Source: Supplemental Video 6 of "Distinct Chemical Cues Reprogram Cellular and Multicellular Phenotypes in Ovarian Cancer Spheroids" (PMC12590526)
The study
The authors grow human ovarian cancer cells (OVCAR-3) in non-adherent suspension, where they form multicellular aggregates. Solid aggregates are called moruloids; aggregates with a fluid-filled central cavity (lumen) are called blastuloids. The authors image these aggregates live and test how their chemical surroundings affect their organisation.

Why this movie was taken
Most experiments use spheroids in free liquid. Here a blastuloid is embedded in a 3D matrix of jammed agarose microparticles, which is soft, viscoelastic, deformable and self-healing, as a proof of concept for imaging in a more solid-like environment. No drug or other chemical treatment is mentioned. Left panel: transmitted-light image. Right panel: green fluorescence from GFP made constitutively by the cells; it marks cells and is not an activity sensor. The two panels appear to show the same field. The printed clock runs from 0 to 10 h over 22 frames; the exact frame interval is not stated. Scale bar 50 µm in each panel.

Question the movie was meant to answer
How do the overall form and the lumen of a blastuloid behave over hours when it is embedded in a soft 3D matrix?

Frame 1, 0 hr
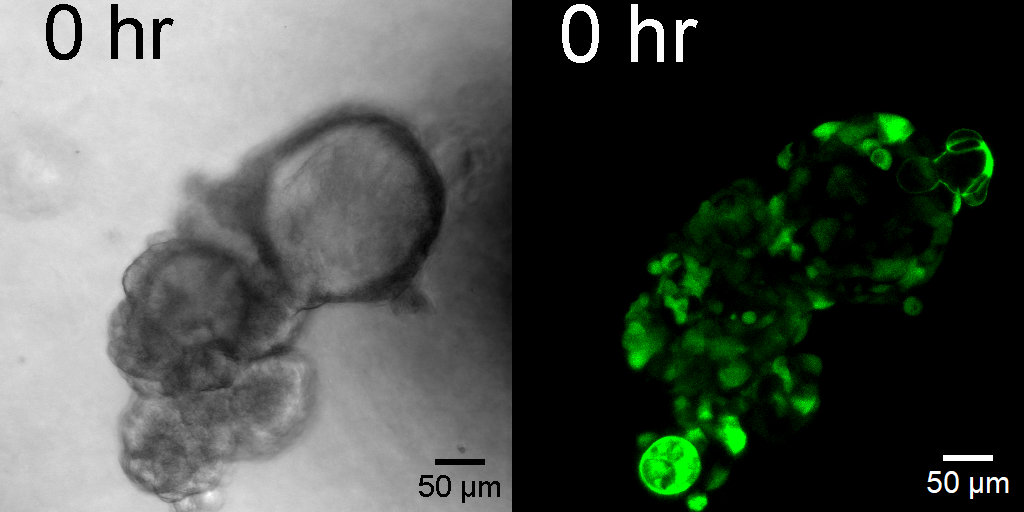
The aggregate is a multilobed cluster of OVCAR-3 cells, and its largest lobe is an inflated blastuloid. There, a thin cell wall encloses a clear, round lumen about 160 µm across that is mostly free of GFP. In other epithelial cysts, cell junctions seal such a wall while ion transport draws water inward. Luminal pressure is then balanced by tension in the wall, from cell-cell adhesion and actomyosin, so a leak or a contraction can shrink the cavity. The round outline and elongated cells along the rim suggest that this lumen is pressurised now, though pressure is not measured. The faint cells seen across the cavity probably belong to wall above or below the focal plane.

The neighbouring lobe may hold a smaller cavity, while the lobes beyond it look more solid, so blastuloid-like and moruloid-like organisation coexist in one connected body. GFP brightness varies from cell to cell, probably through differences in expression and depth. Thin GFP-lined shells bulge from the blastuloid's outer edge, and a bright, vacuole-filled body nearly 70 µm wide sits at the opposite end; these could be blebs or swollen, vacuolated cells.

The jammed agarose can yield and reheal, so the test is whether form and lumen hold steady or remodel within it.

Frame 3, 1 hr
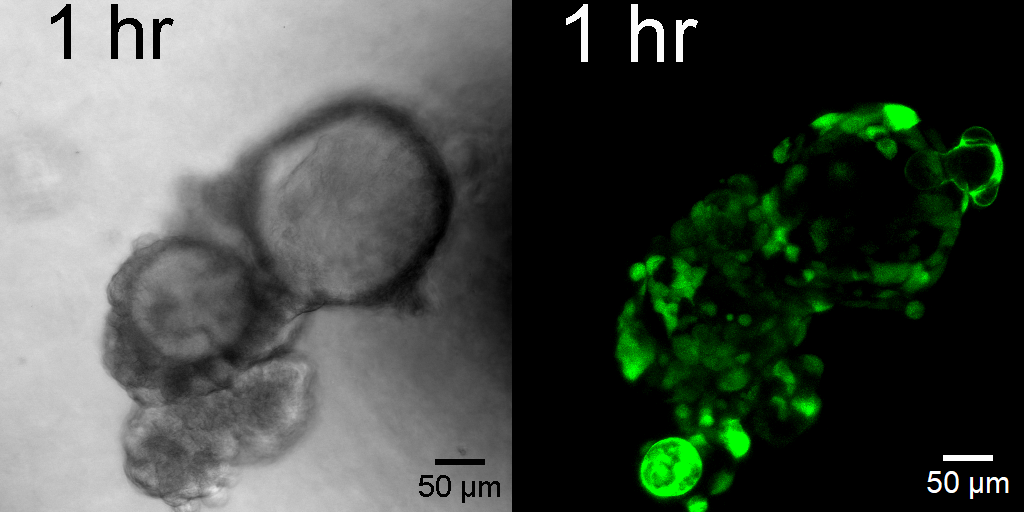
Both hollow lobes appear to be inflating. The blastuloid's lumen stays round as its diameter grows by roughly 5–10%, and its wall and the attached GFP-lined shells move outward together. The neighbouring lobe now shows a clear, round cavity with a sharper rim, which strengthens the earlier guess that it holds its own lumen. The likely driver is net fluid entry: epithelial cells can pump ions into a sealed lumen and water follows, while the wall cells stretch or slide to cover more area. Neither transport nor pressure is measured here.

GFP-marked cells on the smaller lobe's far side shift outward, and the gaps between them widen, as expected if swelling stretches that wall. Cells seen across the main lumen dim, probably because the wall carrying them moves away from the focal plane. A focal shift or slight rotation could exaggerate both changes, but the opposed outward movements favour real expansion. The solid lobes and the vacuole-filled body barely move, so growth is confined to the hollow lobes, and the agarose evidently yields around them.

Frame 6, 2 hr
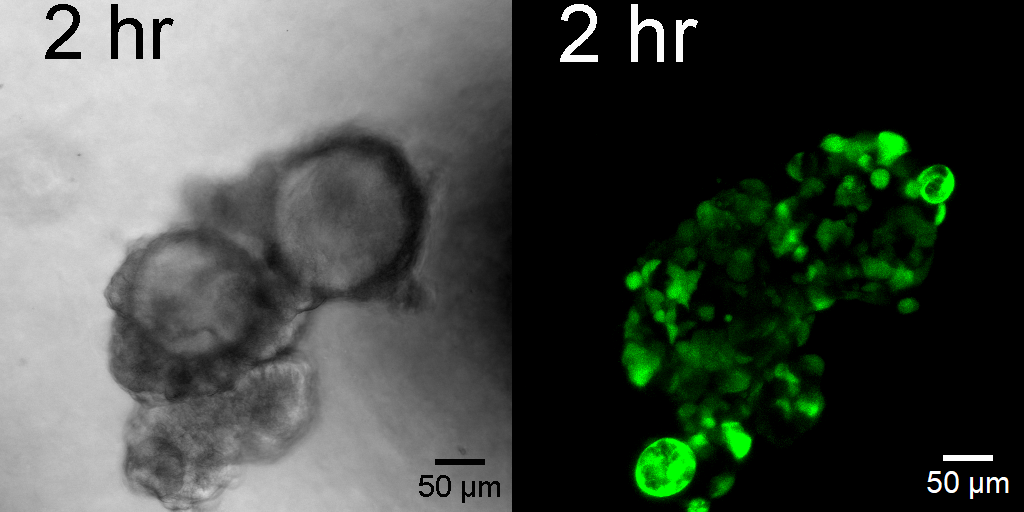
The blastuloid abruptly deflates, which ends the inflation seen earlier. Over most of this interval its wall edges inward only slightly, then within one frame the lumen loses about a fifth of its diameter, from roughly 170 to 135 µm, or about half its volume if it is near-spherical. The probable cause is a brief breach in the stretched wall that lets pressurised fluid out, with elastic tension and actomyosin drawing the cells in. Active contraction could have triggered it; no rupture site or outflow is visible.

The wall cells behave as if stretch was released: elongated GFP-marked cells along the outer rim become rounder, and cells across the cavity appear closer and brighter, partly because the wall moves toward focus. The thin GFP-lined shells collapse in the same step into a compact, thick-rimmed body, so they were probably distended cells or blebs, possibly near the leak.

The neighbouring lumen stays open, so the two cavities probably do not communicate freely. The main lumen remains round, suggesting that it kept or regained some pressure.

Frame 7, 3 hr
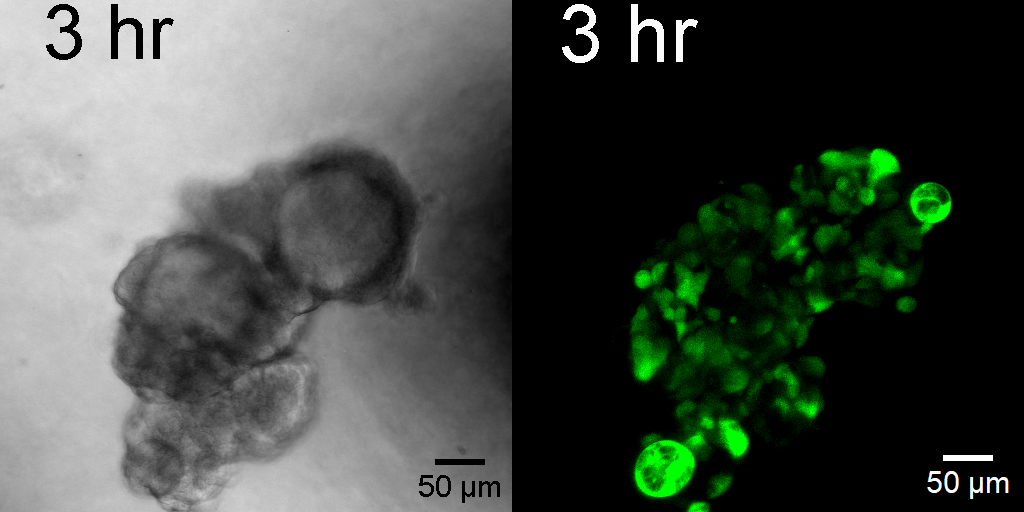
Both hollow lobes have now lost volume: the neighbouring lobe's cavity, still open and sharp-rimmed an hour ago, becomes smaller and hazier as cells fill its lower part. GFP-marked cells on that lobe's far side move inward and the gaps between them narrow, reversing the earlier stretch. Its lumen probably leaked fluid too. The delay fits separate cavities, though slow drainage between them is possible, and some of the haze could be wall moving out of focus.

The main blastuloid keeps shrinking, its lumen losing a further 13–14% of its diameter, to about 117 µm, or roughly a third of its remaining volume if near-spherical. Its leak or contraction had therefore not ended with the first abrupt step. Its wall looks thicker and GFP-marked cells crowd together, as expected when the same cells cover less area. The lumen remains round, so it has not collapsed; residual pressure may still balance wall tension.

The collapsed GFP-lined body on its outer edge rounds up and enlarges slightly around a large internal vacuole, which favours a swollen, vacuolated cell over a transient bleb. The solid lobes barely change.

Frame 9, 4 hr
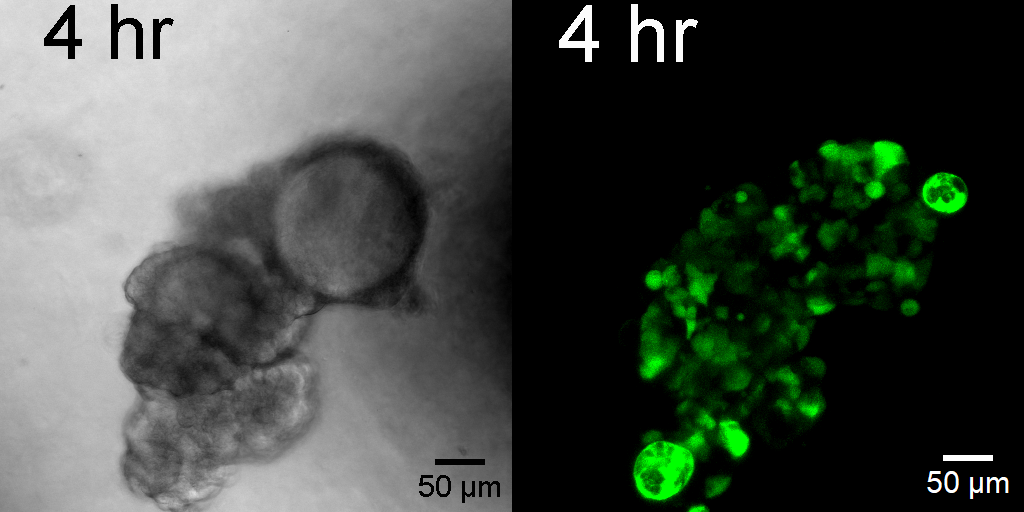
The main blastuloid re-inflates, so its wall must have resealed well enough to hold fluid after the earlier deflation. Its lumen gains about 18% in diameter, to roughly 140 µm, or about 65% in volume if near-spherical, and its rim sharpens while GFP-marked cells near its outer edge move outward. Ion-driven water entry could account for this: the influx needed, roughly 1 µL/cm²/h, is far below the 48 µL/cm²/h of a strongly secreting epithelium, cultured choroid plexus (PMC1774582).

The neighbouring lobe does the opposite in the end. It first swells slightly, then shrinks within one frame step as its far-side GFP-marked cells move inward by about 14 µm and its cavity becomes smaller and hazier. Its loss at 3 hr was therefore partial, and a second leak or contraction is likely. The main lumen gains most while the neighbour is still swelling, and gains less in the step when the neighbour shrinks, so its refilling does not depend on fluid from the neighbour. Some transfer in the second step remains possible, but no channel is visible.

The vacuolated cell rides outward with the blastuloid. Several smaller vacuoles replace the large one in view, through remodelling or rotation. The solid lobes hold their form.

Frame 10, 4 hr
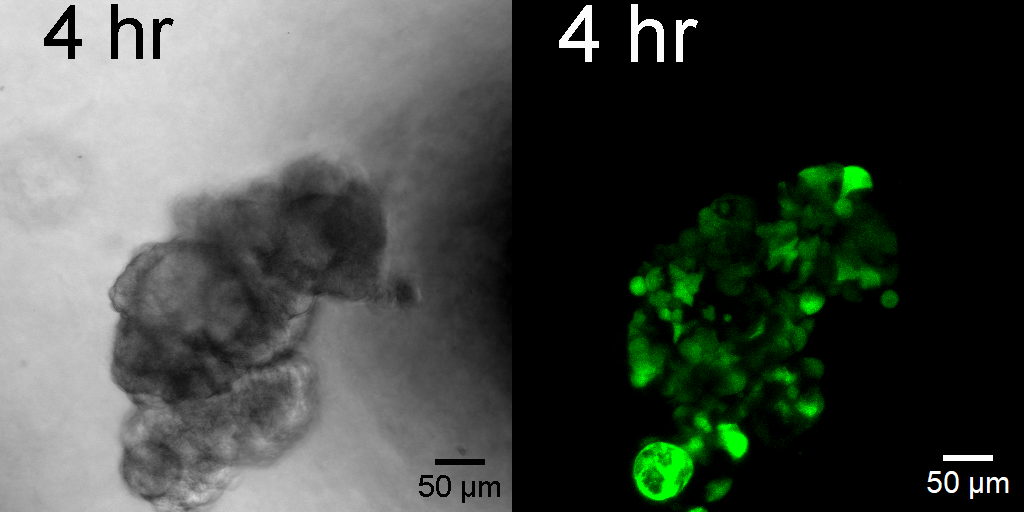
The main blastuloid collapses far more completely than at 2 hr. Within one frame step, its clear, round lumen of roughly 140 µm gives way to a dense, folded lobe with only a hazy remnant of a cavity. The resealed wall has probably failed again, letting fluid escape while elastic recoil and perhaps actomyosin contraction pull the cells inward. It fails at a smaller size than the roughly 170 µm it held before the 2 hr deflation, so no fixed stretch limit explains the failure; the earlier breach may have left the wall weaker, or contraction may have driven it. GFP-marked cells on the far wall move in together, and some become wedge-shaped or narrow, as expected of a wall that buckles once pressure no longer holds it round.

The neighbouring lobe re-expands: its cavity clears and its far-side cells shift outward. This second opposite change keeps intermittent fluid exchange between the lumens possible, but independent secretion or relief from the main lobe's push could also explain it. The neighbour gains far less volume than the main lumen loses, so most fluid probably went elsewhere.

The vacuolated cell disappears from the outer edge; it may have burst, detached or left the focal plane. The solid lobes hardly move.

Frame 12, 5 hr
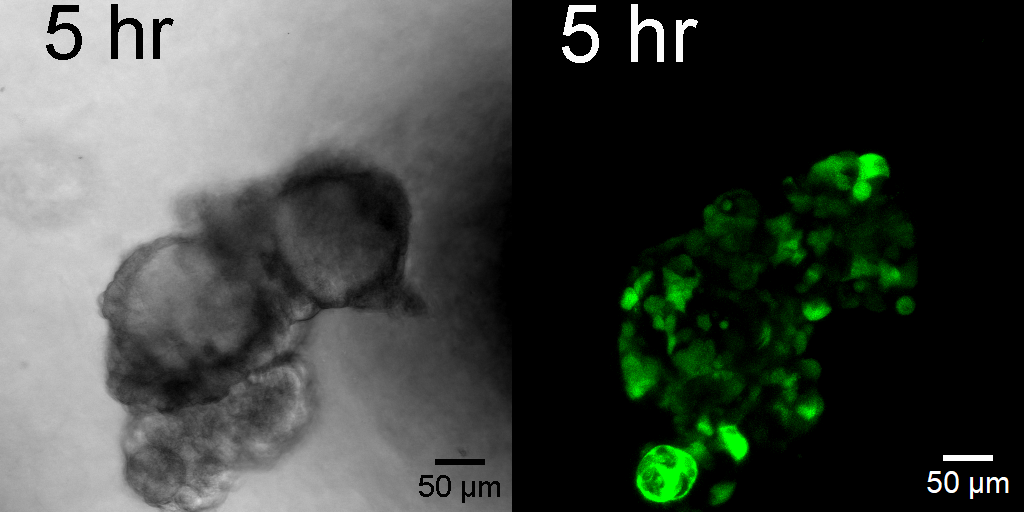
The main blastuloid rebuilds its lumen from the collapsed state while the neighbouring lobe keeps expanding, so its wall has probably resealed again. Its hazy remnant clears and widens progressively into a round, sharp-rimmed cavity about 120 µm across. GFP-marked cells on the far wall move outward and spread apart, and the folds smooth out, as expected when rising pressure stretches a buckled wall. Refilling over successive frames contrasts with the single-step collapse, which fits slow ion-driven water entry and fast release. Filling the whole cavity within about an hour would need roughly 2 µL/cm²/h, plausible for fluid-secreting epithelia.

The neighbour's lumen also widens by perhaps 10–20% as its rim cells shift outward. Simultaneous growth weakens the idea that one lobe mainly fills from the other; both probably gain fluid from their surroundings.

The vacuole-filled body now shows fewer, larger vacuoles, through fusion or rotation. The solid lobe holds its form, and the matrix evidently yields again.

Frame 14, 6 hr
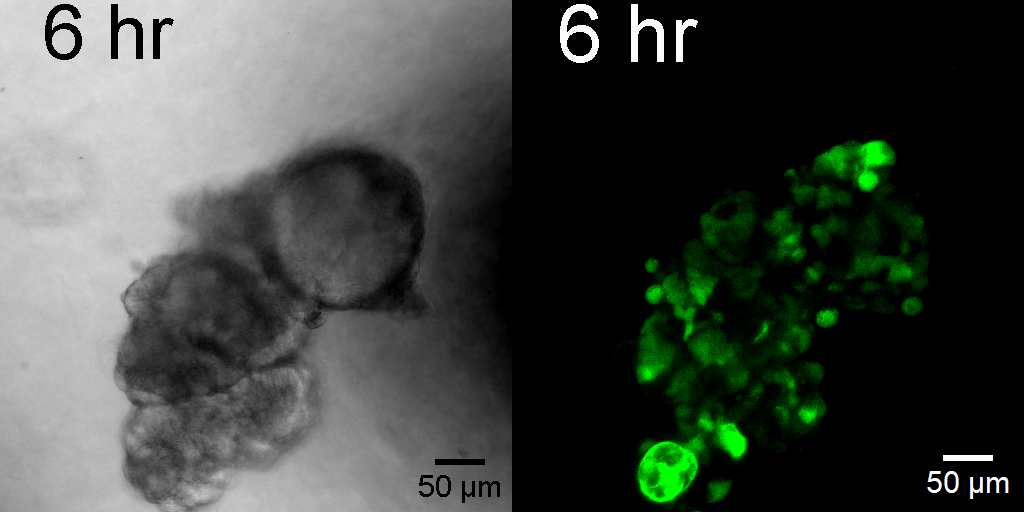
The main blastuloid keeps refilling while the neighbouring lobe loses most of its open lumen, so the two lobes are again out of phase. The main lumen grows about 15–20% in diameter, to roughly 140 µm, adding more than half to its volume if near-spherical, and its far-wall GFP-marked cells move outward, so its resealed wall is holding fluid. The neighbour first shrinks slightly, then caves in within one frame step to a hazy, folded remnant. Its far-side cells move inward by about 20 µm in all, mostly in that step, probably because its stretched wall leaked and recoiled.

The neighbour's loss could roughly match the main lobe's gain, so fluid transfer remains possible. However, the main lobe fills no faster during the neighbour's collapse than before it, and if anything slows, which favours independent secretion and separate leaks.

A rounded GFP-marked cell now protrudes from the cleft between the lobes, and others stand out along the neighbour's rim. Crowding in the shrinking wall may be squeezing them out, though they remain in contact. The solid lobe keeps its form.

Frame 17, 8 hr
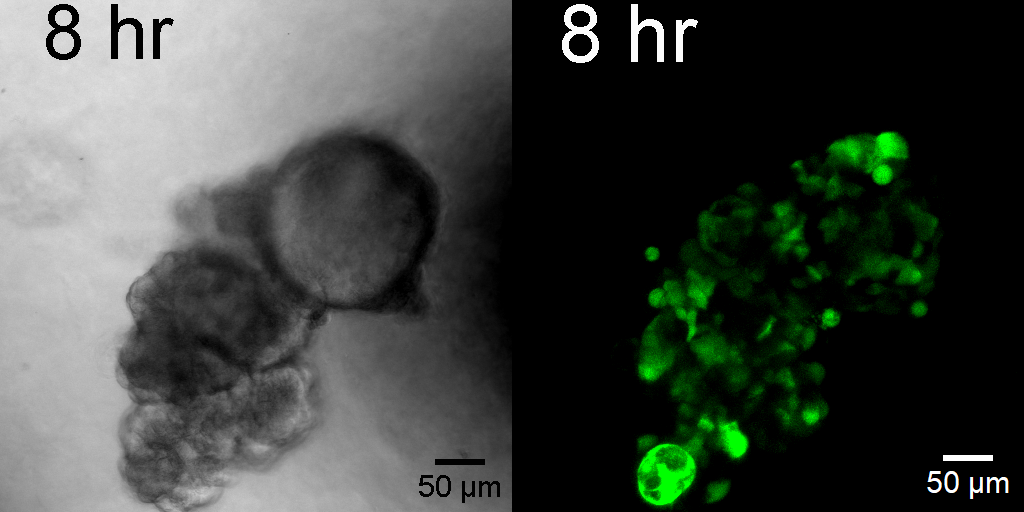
The main blastuloid keeps its lumen inflated without collapsing, so its resealed wall is still holding fluid, but filling has slowed. Its lumen gains only about 5–10% in diameter, to roughly 150 µm, with a pause or slight dip on the way, and GFP-marked cells at its outer end move up to about 15 µm outward. The wall barely moves beside the cleft, so the lobe grows mainly toward its free side, probably because the attached lobes resist more than the yielding agarose. This filling needs only about 0.3–0.5 µL/cm²/h, less than the refilling just after collapse, as expected if rising wall tension or a slow leak opposes secretion. The lumen now exceeds the 140 µm at which it collapsed at 4 hr but remains below its 1 hr peak.

The neighbouring lobe stays folded, with only a hazy hint of cavity returning. With no comparable new loss there, the main lobe's gain further favours independent secretion over transfer.

The rounded cell in the cleft acquires small GFP-bearing fragments, suggesting blebbing or early apoptosis, though it keeps its GFP. Another rounded cell moves about 15 µm farther from the neighbour's rim, so it has probably been shed. The solid lobe remains stable.

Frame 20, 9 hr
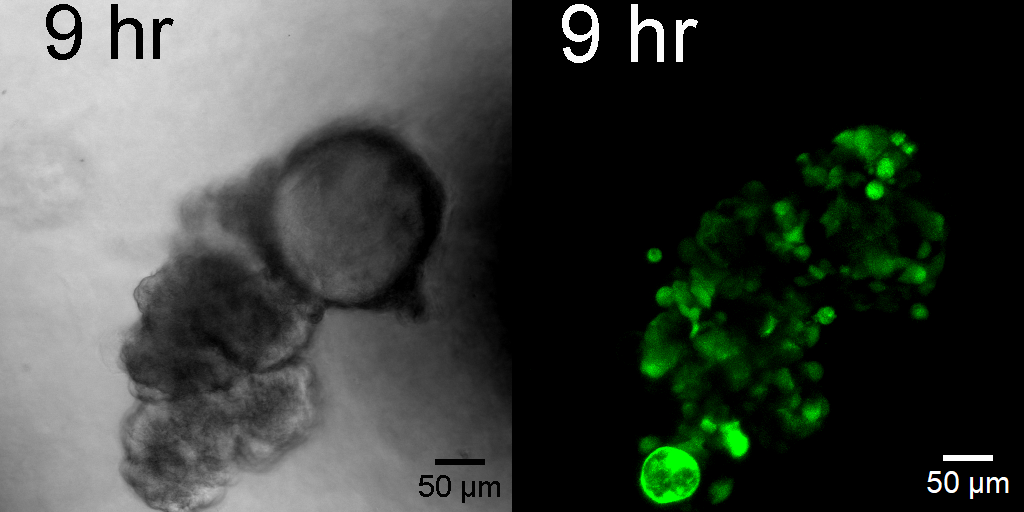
The neighbouring lobe completes another fill-and-fail cycle, while the main blastuloid keeps its lumen open. The neighbour's hazy cavity first clears and widens, and its far-side GFP-marked cells shift outward. Within one frame step the cavity then darkens and folds, and those cells recoil by about 10–13 µm, so its resealed wall has probably leaked again. The main lumen makes no matching gain in that step; it narrows by about 4%, which further weakens fluid transfer between the lobes. It had first widened to about 160 µm and now measures about 153 µm, a net gain of a few percent, as expected if secretion is nearly balanced by wall tension and slow or brief leakage.

The brightest cell at the main lobe's outer end breaks up into several rounded, GFP-retaining bodies. Apoptotic fragmentation is likely, though overstretch could have injured it. The lumen stays round, so neighbouring cells probably keep the wall sealed there.

The isolated cell stays put while the neighbour's rim moves out and back, supporting its detachment. The solid lobe is unchanged.

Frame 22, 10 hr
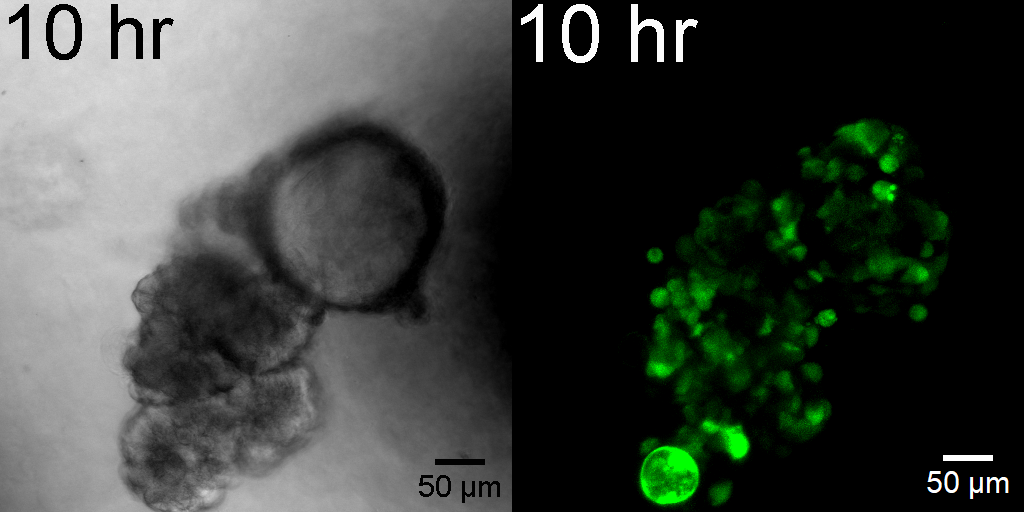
The main blastuloid holds its lumen to the end of the recording, so its resealed wall still retains fluid. The cavity stays round and gains at most a few percent in width, while its outer-end GFP-marked cells shift outward by only about 5 µm. Secretion probably now barely exceeds wall tension and slow leakage.

The neighbouring lobe remains folded without reopening, and part of its far-side rim moves inward by roughly 5 µm as its cells crowd together. Its wall may still be leaking or contracting, or secretion may not yet have recovered.

Cell damage continues at the main lobe's outer end. A smooth, rounded cell sprouts small bodies, then carries two bright ones, which suggests apoptotic blebbing. Nearby fragments become dim and speckled, perhaps losing GFP through leaky membranes, or leaving focus. The lumen survives, so this damage has not opened a large breach.

The solid lobe keeps its form. Over 10 hours, the yielding matrix has accommodated repeated filling and collapse, while the connected body persisted.

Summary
The blastuloid behaves like an epithelial cyst that fills, fails and reseals. Its cells probably pump ions into the lumen, water follows, and pressure stretches the wall until it leaks, recoils and reseals. The movie shows the shape changes; pressure, transport and breach sites are inferred.

The main lumen swelled from about 160 to 177 µm by 1 hr, lost about half its volume abruptly at 2 hr and a further third by 3 hr. It partly refilled to 140 µm near 4 hr, then collapsed within one frame step into a dense, folded lobe while the clock still read 4 hr. By 5 hr it had reopened a round lumen about 120 µm across. It reached about 150 µm at 8 hr, fluctuated between about 150 and 160 µm and ended near 156 µm, close to its starting size but below its peak.

The neighbouring hollow lobe also filled and failed, often out of phase, and ended folded. The solid lobes kept their form. Some cells rounded up, fragmented or probably left the rim, yet the body stayed connected and the agarose yielded around each change.

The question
The movie answers this partly. For this one aggregate, the description is clear: the multilobed form persists for 10 hours, but the lumen is dynamic, losing most of its volume and regaining it. The neighbouring lobe is still folded at 10 hr, so recovery is not guaranteed within the recording.

The matrix is not needed for such cycles. In the same study's free-liquid movie, a GFP-marked two-lobed blastuloid also empties and refills, and lumen size fluctuates in earlier work on suspended OVCAR-3 blastuloids (PMC8358442). Embedding therefore permits the behaviour; whether it changes the rate is open, because there is one aggregate per condition here. Frames about half an hour apart also hide how each collapse begins, and a single plane makes volumes approximate.

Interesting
1. The main lumen refills over several frames but collapses within one. In free liquid, imaged every 10 minutes, one lobe folds within about 20 minutes and reopens over hours, while its partner deflates more gradually. In Hydra spheroids, slow osmotic filling ends when stretch reaches a threshold and the tissue ruptures (PMC8664257). Here a fixed size threshold does not fit: the lumen failed at about 170 µm, then at 140 µm, then held to 160 µm. Wall weakening or contraction could explain this. Wall cells in the study's E-cadherin movie still look joined after similar collapses, so any breach may be small or brief. A luminal dextran would reveal leaks; ion-transport inhibitors and blebbistatin would separate secretion from contraction.

2. The two hollow lobes often change in opposite directions, yet sometimes grow together, and the main lumen does not fill faster when its neighbour empties. Separate lumens with their own cycles seem likelier than fluid exchange, with moderate confidence. Injecting dye into one lumen, or puncturing one wall by laser, would test for connection.

3. Vacuole-filled bodies sit at the aggregate's ends: one about 43 µm wide vanishes from the main lobe around its large collapse, while another, 65–70 µm wide, persists for 10 hours. They could be swollen, giant or fused cells, stressed or taking up fluid. The vacuoles are clear, but their meaning, and any link to the collapse, is uncertain. Dextran uptake, caspase and membrane-integrity dyes would help, with low-light controls for phototoxicity.

